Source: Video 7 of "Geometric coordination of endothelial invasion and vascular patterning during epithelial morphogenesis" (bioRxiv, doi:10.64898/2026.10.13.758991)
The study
The authors culture embryonic mouse epididymides (isolated at E15.5–E17.5) and use two-photon live imaging, drugs and modelling to study how endothelial cells behave around the epithelial tubule while the organ changes shape.

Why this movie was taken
To follow ERK signalling over time in living tissue containing both endothelial cells and the epithelial tubule. The explant is from a transgenic mouse carrying the hyBRET-ERK-NES biosensor; no drug is mentioned for this movie. Colour shows ERK activity as the FRET/CFP ratio on a blue–white–magenta scale (blue lower, magenta higher, judging from the scale order); brightness shows FRET-channel intensity. Colours therefore do not mark cell types, and structures are not labelled in the frames. Single panel. The printed clock runs from −480 to 480 min, with zero a reference time chosen by the authors; 97 frames imply about 10 min per frame. Scale bar 50 µm. The exact embryonic stage is not stated.

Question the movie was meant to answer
Does ERK activity in endothelial cells vary in space and time, and is it related to where the endothelial front lies relative to the tubule?

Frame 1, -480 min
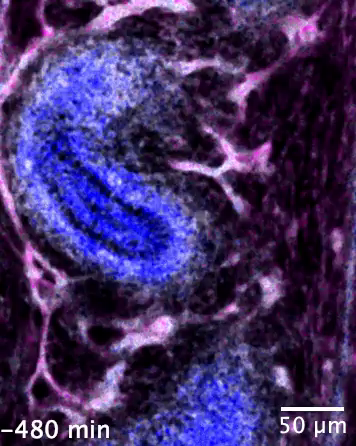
The developing epididymis is a single epithelial tubule that bends and coils inside mesenchyme while a vascular network is remodelled around it. The thick, curved structure is most likely that tubule cut through a bend, with another tubule loop below it. The slender branching strands are probably endothelial, judged by shape because the biosensor is not cell-type specific.

In other vessels, VEGF acting through VEGFR2 activates the Ras–Raf–MEK–ERK cascade, which supports endothelial migration and proliferation. When ERK phosphorylates the sensor, the sensor folds and FRET rises; its nuclear export signal restricts the readout mainly to cytoplasm. The experiment asks whether endothelial ERK activity varies over time and with the position of the vascular front relative to the tubule.

At −480 min, the two tissues are in different signalling states: the putative endothelium has a high FRET/CFP ratio, whereas the epithelium is low, especially in its inner zone, and somewhat higher toward its basal edge. One strand follows the tubule's convex side, while branched segments lie in the mesenchyme on the concave side, some pointing toward the epithelium. These could be sprouts or vessels leaving the optical plane. The strands vary modestly in ratio, but one frame cannot show whether ERK is pulsing or sustained.

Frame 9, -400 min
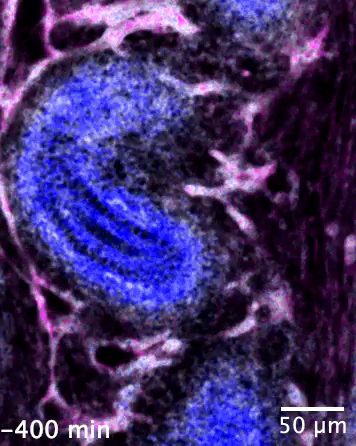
The putative endothelium keeps its high ERK activity for these 80 minutes, arguing for a sustained state rather than one brief pulse, though slower waves remain possible. The epithelium stays low, and its upper arm and basal edge now look more uniformly low. That may be a real fall in ERK, but the tissue is drifting and another tubule loop is entering the plane, so a shifted section could contribute.

The vascular network remodels locally without a clear advance of its front. The branched segment on the concave side keeps its arms, and its tip moves largely with the tubule rather than closing the gap. Below the bend, a fine process pointing toward the epithelium shortens and is mostly lost by about −430 min, probably a filopodium retracting, or tilting out of focus. Nearby, a thick strand resolves into two thinner ones around a slit, and a small mesh becomes clearer. Splitting or lumen opening could explain this, as could the focal shift.

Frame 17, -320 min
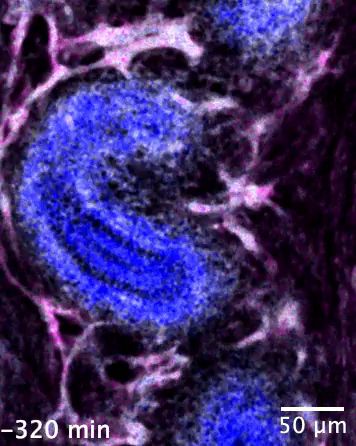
The endothelial network is rewiring locally rather than advancing on the tubule. On the concave side, a strand above the branched segment extends a thin process down toward it. By about −360 min the two nearly meet, and they remain close at −320 min, perhaps the start of an anastomosis, though contact is not resolved in one plane. The segment's upper arm shortens meanwhile, and its epithelium-facing process shortens slightly, so the gap to the bend's inner apex widens to roughly 65 µm.

On the convex side, the main vessel sends a thin, filopodium-like spike toward the tubule's basal edge; it is clear by −390 min and still there at −320 min, probing the epithelium. Below the bend, a thin curved strand appears by −330 min, linking the vertical strand to the tubule's underside, as a new sprout or a vessel entering focus.

ERK activity stays high in these putative endothelial cells whether processes extend or shorten, so it does not simply switch with protrusion. The epithelium remains low, but its upper arm's concave edge again shows a higher-ratio rim, weakening the earlier suggestion of a lasting basal ERK fall.

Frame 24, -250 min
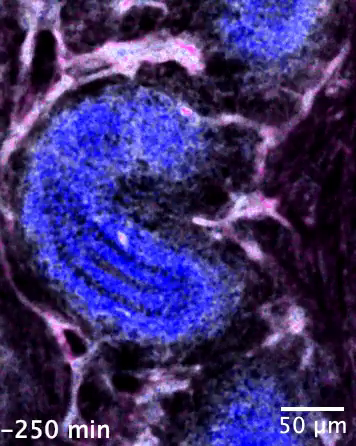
The endothelial network is linking up in one place and loosening in another. On the tubule's concave side, the short strand beside the upper arm puts out a brief filopodium-like spike at −310 to −300 min, then reaches the strand descending toward the branched segment, and looks continuous with it from about −280 min. This fits anastomosis, although a vessel levelling into the plane would look similar. The branched segment's lower limb separates from its base by about −280 min. Its epithelium-facing process is now a short stub, so the front has not begun to advance. On the convex side, the spike that reached the tubule's edge at about −310 min shrinks back by −250 min, as an exploratory filopodium would.

Endothelial ERK stays high with local peaks. The one at the end of the thick convex-side strand, present earlier and weaker at −320 min, strengthens again from −280 min, and another persists at the upper arm's edge. A compact high-ratio spot also emerges within the low-ERK epithelium of the lower arm. It could be an activated, dying or immune cell, or a mitotic one, since earlier ERK sensors of this family also respond to CDK1 in G2/M (PMC12616953).

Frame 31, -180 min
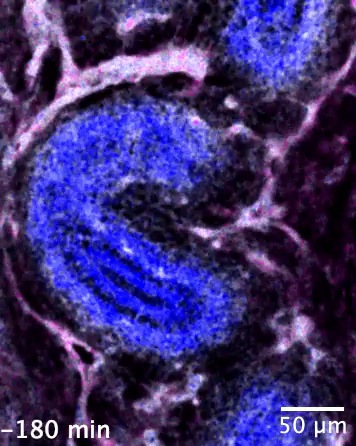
The endothelial network is consolidating its junction on the tubule's concave side. The descending strand now looks continuous with the branched segment, the best support so far for anastomosis there. Meanwhile the link to the upper arm thins into fragments, through retraction or by tilting out of the plane. The epithelium-facing process stays a short stub and its tip still does not advance. On the convex side, slits inside the thick strand close progressively until it reads as one broad vessel, through fusion of neighbouring branches or a focal shift.

Endothelial ERK stays high throughout this rewiring, but the peak at the thick strand's end fades, so local rises can subside without the baseline falling. In the lower arm, the compact epithelial spot dims by about −220 min and others appear nearby from −200 min; brief mitotic or single-cell ERK signals are plausible. A higher-ratio patch also emerges and persists at the inner bend's basal edge, suggesting locally higher epithelial ERK.

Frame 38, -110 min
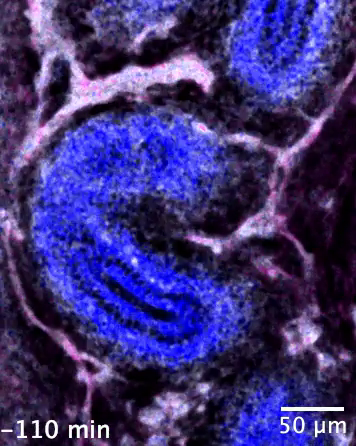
The endothelial network is closing loops and probing the tubule's inner bend. On the convex side, a short side branch that ended near the main vessel extends or comes into focus from about −160 min and joins it, enclosing an oval island of mesenchyme. Below the bend, the slit at a fork shrinks. On the concave side, the strand toward the upper arm looks continuous with the junction again by −120 min; so quick a return suggests its earlier break was tilting through the plane.

The epithelium-facing stub puts out a thin extension, its first modest advance, of about 10 µm by −160 min, and then holds, consistent with filopodial probing. Its ERK stays near the level it has held since the start, so no rise accompanies the extension. The persistent peak at the upper arm's edge lies beside the restored strand, so it is probably endothelial.

The epithelium stays low overall. Its higher-ratio patch at the inner bend fades, while one compact spot persists throughout, making a very brief single-cell signal less likely.

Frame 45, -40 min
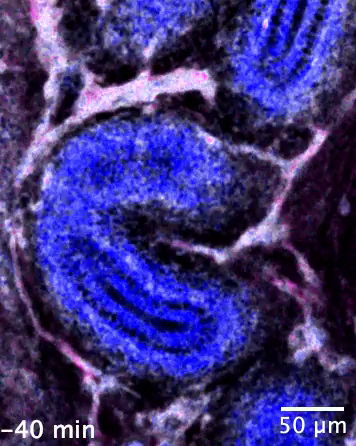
The endothelial network is now sending a front into the tubule's inner bend while ERK in that front starts to fall. From about −90 min, the epithelium-facing process lengthens and thins steadily, gaining roughly 15–20 µm while its base stays attached to the junction, so the gap to the bend's inner apex closes from about 50 to about 35 µm. Because the tubule drifts the opposite way, this is real movement, consistent with tip-cell sprouting, perhaps guided by VEGF from nearby tissue.

The ratio, steady until now, drops along the shaft and parent junction from about −80 min, while the thin leading part stays near its earlier level. The broad convex-side vessel hardly changes, so a general loss of signal is unlikely. ERK may therefore be switching down behind the tip as it advances, though blending with nearby low-ratio tissue could contribute.

Elsewhere, new contacts appear. The convex-side vessel raises a spike that seems to meet the strand above it by about −50 min, and a short process appears toward the epithelium from −50 min. The vessel leading away from the junction becomes interrupted, possibly by leaving the plane. The epithelium stays low; its compact spot fades from about −90 min.

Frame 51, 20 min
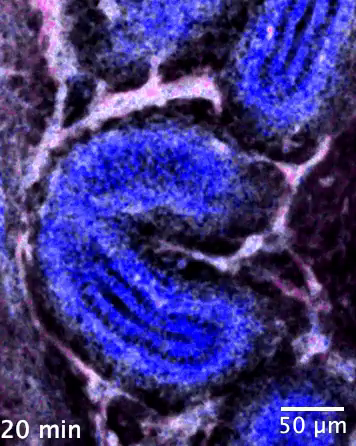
The sprouting front is arriving in the tubule's inner bend and its ERK activity completes a marked fall. The process lengthens by only a few micrometres more, and the inner apex of the bend also shifts toward it, so the gap narrows to roughly 27 µm. Its faint leading part fills in and a small fork becomes visible at the tip, as when a tip cell extends competing filopodia.

The drop in ratio that began in the shaft and junction now reaches the tip, which loses its high ratio between about −20 and 20 min. Over the whole approach the sprout falls by roughly a tenth of the colour scale, while the convex-side vessel and the epithelium change little, so this looks like a local decline as the front nears the epithelium. Overlap with low-ratio epithelium could add to it.

On the convex side, the bridge between the main vessel and the strand above persists and thickens. The vessel's free end extends a short hook, and the neighbouring spur thins so that the island it enclosed reopens or tilts. Local peaks move: the spur's fades by 20 min while one sits at the bridge's base, and that at the upper arm's edge subsides from −10 min. The epithelium stays low as the lower arm begins to bend.

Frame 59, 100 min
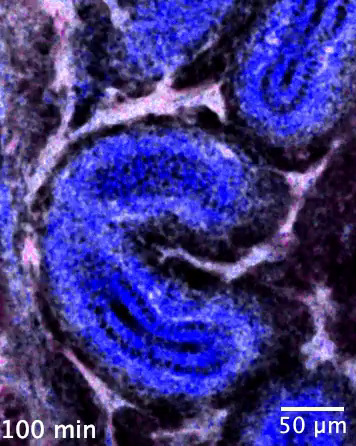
The sprout in the tubule's inner bend has switched from advancing to holding its place. Its tip makes no clear further gain and stays roughly 25–30 µm short of the bend's inner apex, although its shaft becomes stouter. The small fork at the tip widens and is most distinct by 100 min, so the tip cell still explores while the front holds. ERK in the sprout and parent junction stays at its new, lower level rather than recovering. In zebrafish vessels, migrating endothelial cells have higher ERK than non-migrating ones (PMC8175085), which fits a front that has stopped; one sprout cannot establish the link.

The tubule itself is changing shape: the lower arm, nearly straight before, kinks so that its apical lines bend round a new inner corner, through folding or a changing section. Beyond the junction, the two converging strands fade from about 60 min, through pruning or loss of focus. On the convex side, the vessel's hook broadens into a foot, and its bridge stays attached.

ERK stays dynamic elsewhere: a compact peak builds from about 60 min in the strand beside the outer bend, the bridge-base peak weakens, and the upper-arm edge peak is high again by 60 min, so it fluctuates. The epithelium remains low.

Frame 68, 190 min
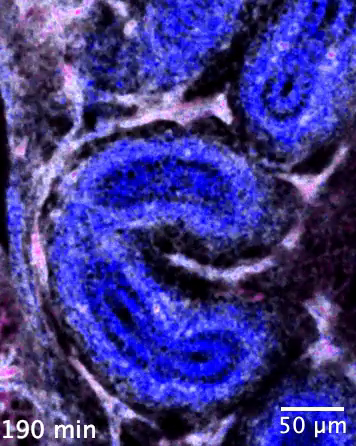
The inner-bend sprout is holding its distance from the epithelium while the tubule folds beside it. Once tissue drift is allowed for, its tip barely moves, and its fork gives way to a single blunt end by about 160 min, as if the tip cell withdrew its competing filopodia. Its ERK ratio stays at the lower level reached on arrival. The lower arm meanwhile bends into a clear V, its lumen now cut as two separate limbs around a new inner corner; this fits progressive folding, though a shifting section could exaggerate it. From about 160 min the sprout's parent vessel thins and breaks into pieces, through regression, cell rearrangement or tilting out of the plane.

The convex-side network becomes more continuous. A compact cell or process beside the main vessel elongates until it meets the bridge by about 180 min, outlining a slit. The foot sends a curled process toward the epithelium at 120–130 min, then withdraws it.

ERK stays regional: the outer-bend peak persists as its strand lengthens, and the main vessel remains higher than the sprout. The epithelium remains low, apart from single-cell-sized spots; two lie side by side in the lower arm at 130–140 min, perhaps division or neighbouring activated cells.

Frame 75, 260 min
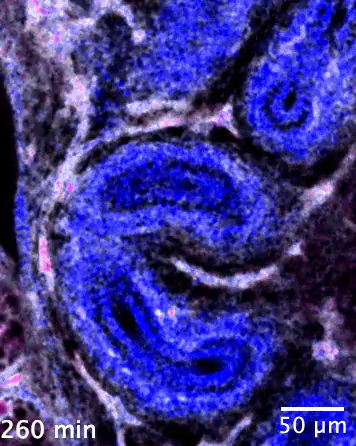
The convex-side network is separating after hours of contact. The slit beside the main vessel lengthens until, by about 240 min, two roughly parallel strands run between the tubule loops and the bridge no longer clearly joins them. This could be splitting or loss of a contact, but the tubule's dark lumens also widen, so a shifted section may contribute.

The inner-bend sprout remains stalled, moving only with the tissue, and its parent vessel stays interrupted. It keeps the lower ERK ratio it reached on arriving in the fold, below that of the outer-bend strand, which fits an endothelial front that is holding position. Beside the upper arm, the branched strand loses its epithelium-facing arm and becomes spindle-shaped, probably a retraction or reorientation; its ratio falls slightly.

Endothelial ERK therefore still varies regionally: the outer-bend peak persists, while compact peaks emerge just above it from about 240 min, where endothelium and epithelium are hard to separate. The epithelium stays low except for two adjacent cell-sized spots in the lower arm at 260 min.

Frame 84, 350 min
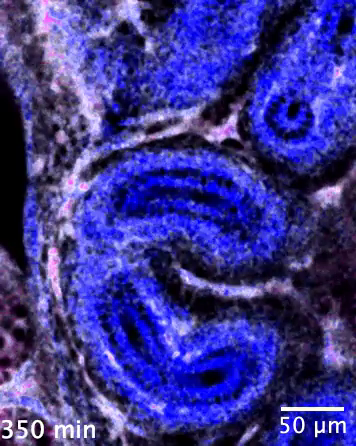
The convex-side network is exchanging connections again. The two parallel strands rejoin at their outer-right junction by 280 min, and this join persists while the upper strand lengthens and the slit narrows; zippering is possible. The vertical strand's link to the outer bend thins from about 320 min to a thread and is barely continuous at 350 min, through retraction or tilting. Sharper lumen and cell layers in the upper arm show that the section is still shifting.

The inner-bend sprout stays stalled at low ERK, its tip keeping roughly 25 µm from the bend's inner apex, while its rear end extends faintly back toward the old parent vessel, so that interruption may not have been true regression.

Endothelial ERK remains regional: the outer-bend peak and the compact peaks above it persist. In the lower arm, the paired spots give way to a small cluster along the inner bend by 340 min, consistent with local epithelial ERK activation or mitosis. A compact high-ratio spot beside it in the mesenchyme at 290–320 min disappears, perhaps an immune or dying cell.

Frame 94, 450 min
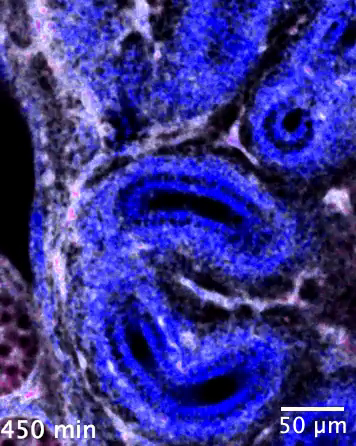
The tubule's lumen comes into view as a continuous channel: in the upper arm a small cavity appears by 370–380 min, lengthens through 400–420 min and is a smooth, open slit by 430 min, bordered by low-ERK apical epithelium. Fluid secretion could inflate it, but lumens in the lower arm and neighbouring loop also widen, so the optical plane is probably nearing the tubule's midline.

On the convex side, the endothelial junction between the loops narrows to a triangular body and extends a thin process along the outside of the upper arm, clear from about 420 min. Its body stays high in ERK while the process is lower. Its join to the parallel strands fades, and the main convex-side vessel also drops in ratio over this interval, though its change in section may contribute.

The inner-bend sprout's tip remains stalled at low ERK, but its rear end resolves into a fork by 430–450 min, through branching or reconnection in the shifting plane. The outer-bend ERK peak weakens, while the compact peaks above it persist.

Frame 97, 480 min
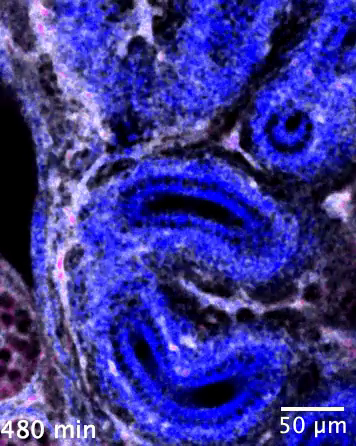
The system ends the movie with its signalling contrast intact: the putative endothelium remains higher in ERK activity than the epithelium, although most of it is lower than at the start. The outer-bend peak, weaker around 400 min, is compact and strong again by 480 min, so it fluctuates. The uppermost of the peaks above it fades after 450 min.

On the convex side, mesenchymal spaces open next to the vessels. A gap between the tubule and the strand hugging its shoulder becomes sharper and wider from 460 min, and a dark oval grows beside the outer-bend strand. Loosening of matrix or an opening lumen could produce this, though the section is still shifting. Above the shoulder, a small ring with a high-ratio spot appears, perhaps a capillary profile coming into the plane.

The inner-bend sprout still makes no advance, and it grows thinner and patchier, probably partly from focus. Across the movie, its ERK was steady before the advance, fell as it approached the epithelium and did not recover while it held its distance. That links lower ERK to front position in this one sprout, without showing which causes which. The paired epithelial spots at the lower inner bend persist.

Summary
The epididymal tubule coils through mesenchyme while a vascular network, identified here by shape, remodels around it. The biosensor shows a lasting contrast: putative endothelium is high in ERK activity and epithelium is low, lowest near its apical side.

From −480 to −180 min, strands on the concave side shift and link locally while the process facing the inner bend shortens, its gap to the bend's inner apex widening from about 55 to 65 µm. It probes about 10 µm by −160 min, then advances from about −90 min, lengthening 15–20 µm by −40 min. By 20 min the gap is about 27 µm, and it then stays at roughly 20–30 µm. A fork at its tip, visible from about zero, is lost by 160 min. During the advance the sprout's ERK ratio falls, and it stays lower.

From about 20 min the tubule's lower arm kinks, becoming a clear V by 190 min. On the convex side, contacts form, separate and rejoin, with a bridge appearing near −50 min and becoming uncertain by 240 min. Lumens become prominent late, including an open slit in the upper arm by 430 min. Because the section drifts, some apparent rewiring, folding and lumen opening may reflect a changing plane.

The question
Yes for variation in space and time; for front position, there is one clear example. Peaks sit beside the upper arm at −250 min and along the outer bend at 260 and 480 min, and individual peaks fade and return.

The inner-bend sprout's ratio is steady near the colour scale's midpoint until about −90 min. It then falls by roughly a tenth of the scale by about 20 min, as the front approaches, and stays low while the front holds its distance (compare −120, −40, 20 and 260 min). The shaft and junction fall first and the leading tip about an hour later. The convex-side vessel and epithelium change little over those hours, so a general signal loss does not explain it. This fits ERK declining as a front passes from approach to holding, and in zebrafish vessels migrating endothelial cells have higher ERK than non-migrating ones (PMC8175085). Another explant in the same study shows a front that also waits, advances into the fold and then holds its distance. However, this is one sprout without an endothelial marker, overlap with low-ratio epithelium could contribute, other regions drift lower later, and the order of events does not prove cause.

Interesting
1. Compact high-ratio spots recur in the lower epithelial arm, as at −250 min, and form pairs near its new inner corner at 260 and 480 min. They could be locally activated, mitotic, dying or immune cells; earlier ERK sensors of this family also respond to CDK1 (PMC12616953). I am confident they recur, but not of their identity. A nuclear marker, phospho-histone H3, cleaved caspase-3 and CD45 staining, and MEK inhibition would separate these.

2. The outer-bend strand holds fluctuating ERK peaks for hours where it is confined between the tubule and the organ's margin, while the sprout in the fold stays low. Tissue stretch or local growth factors might sustain them. Confidence in the peaks is moderate, and in the cause low. Tracking volumes with an endothelial reporter, altering tension and inhibiting VEGFR2 would test this.

3. The epithelium's ratio falls toward the lumen, clearest at 260 and 480 min, perhaps because basal cell regions lie nearer mesenchymal ligands. Confidence in the pattern is fairly high, but depth or sensor distribution could contribute. Phospho-ERK staining and a phosphorylation-dead sensor would check it.

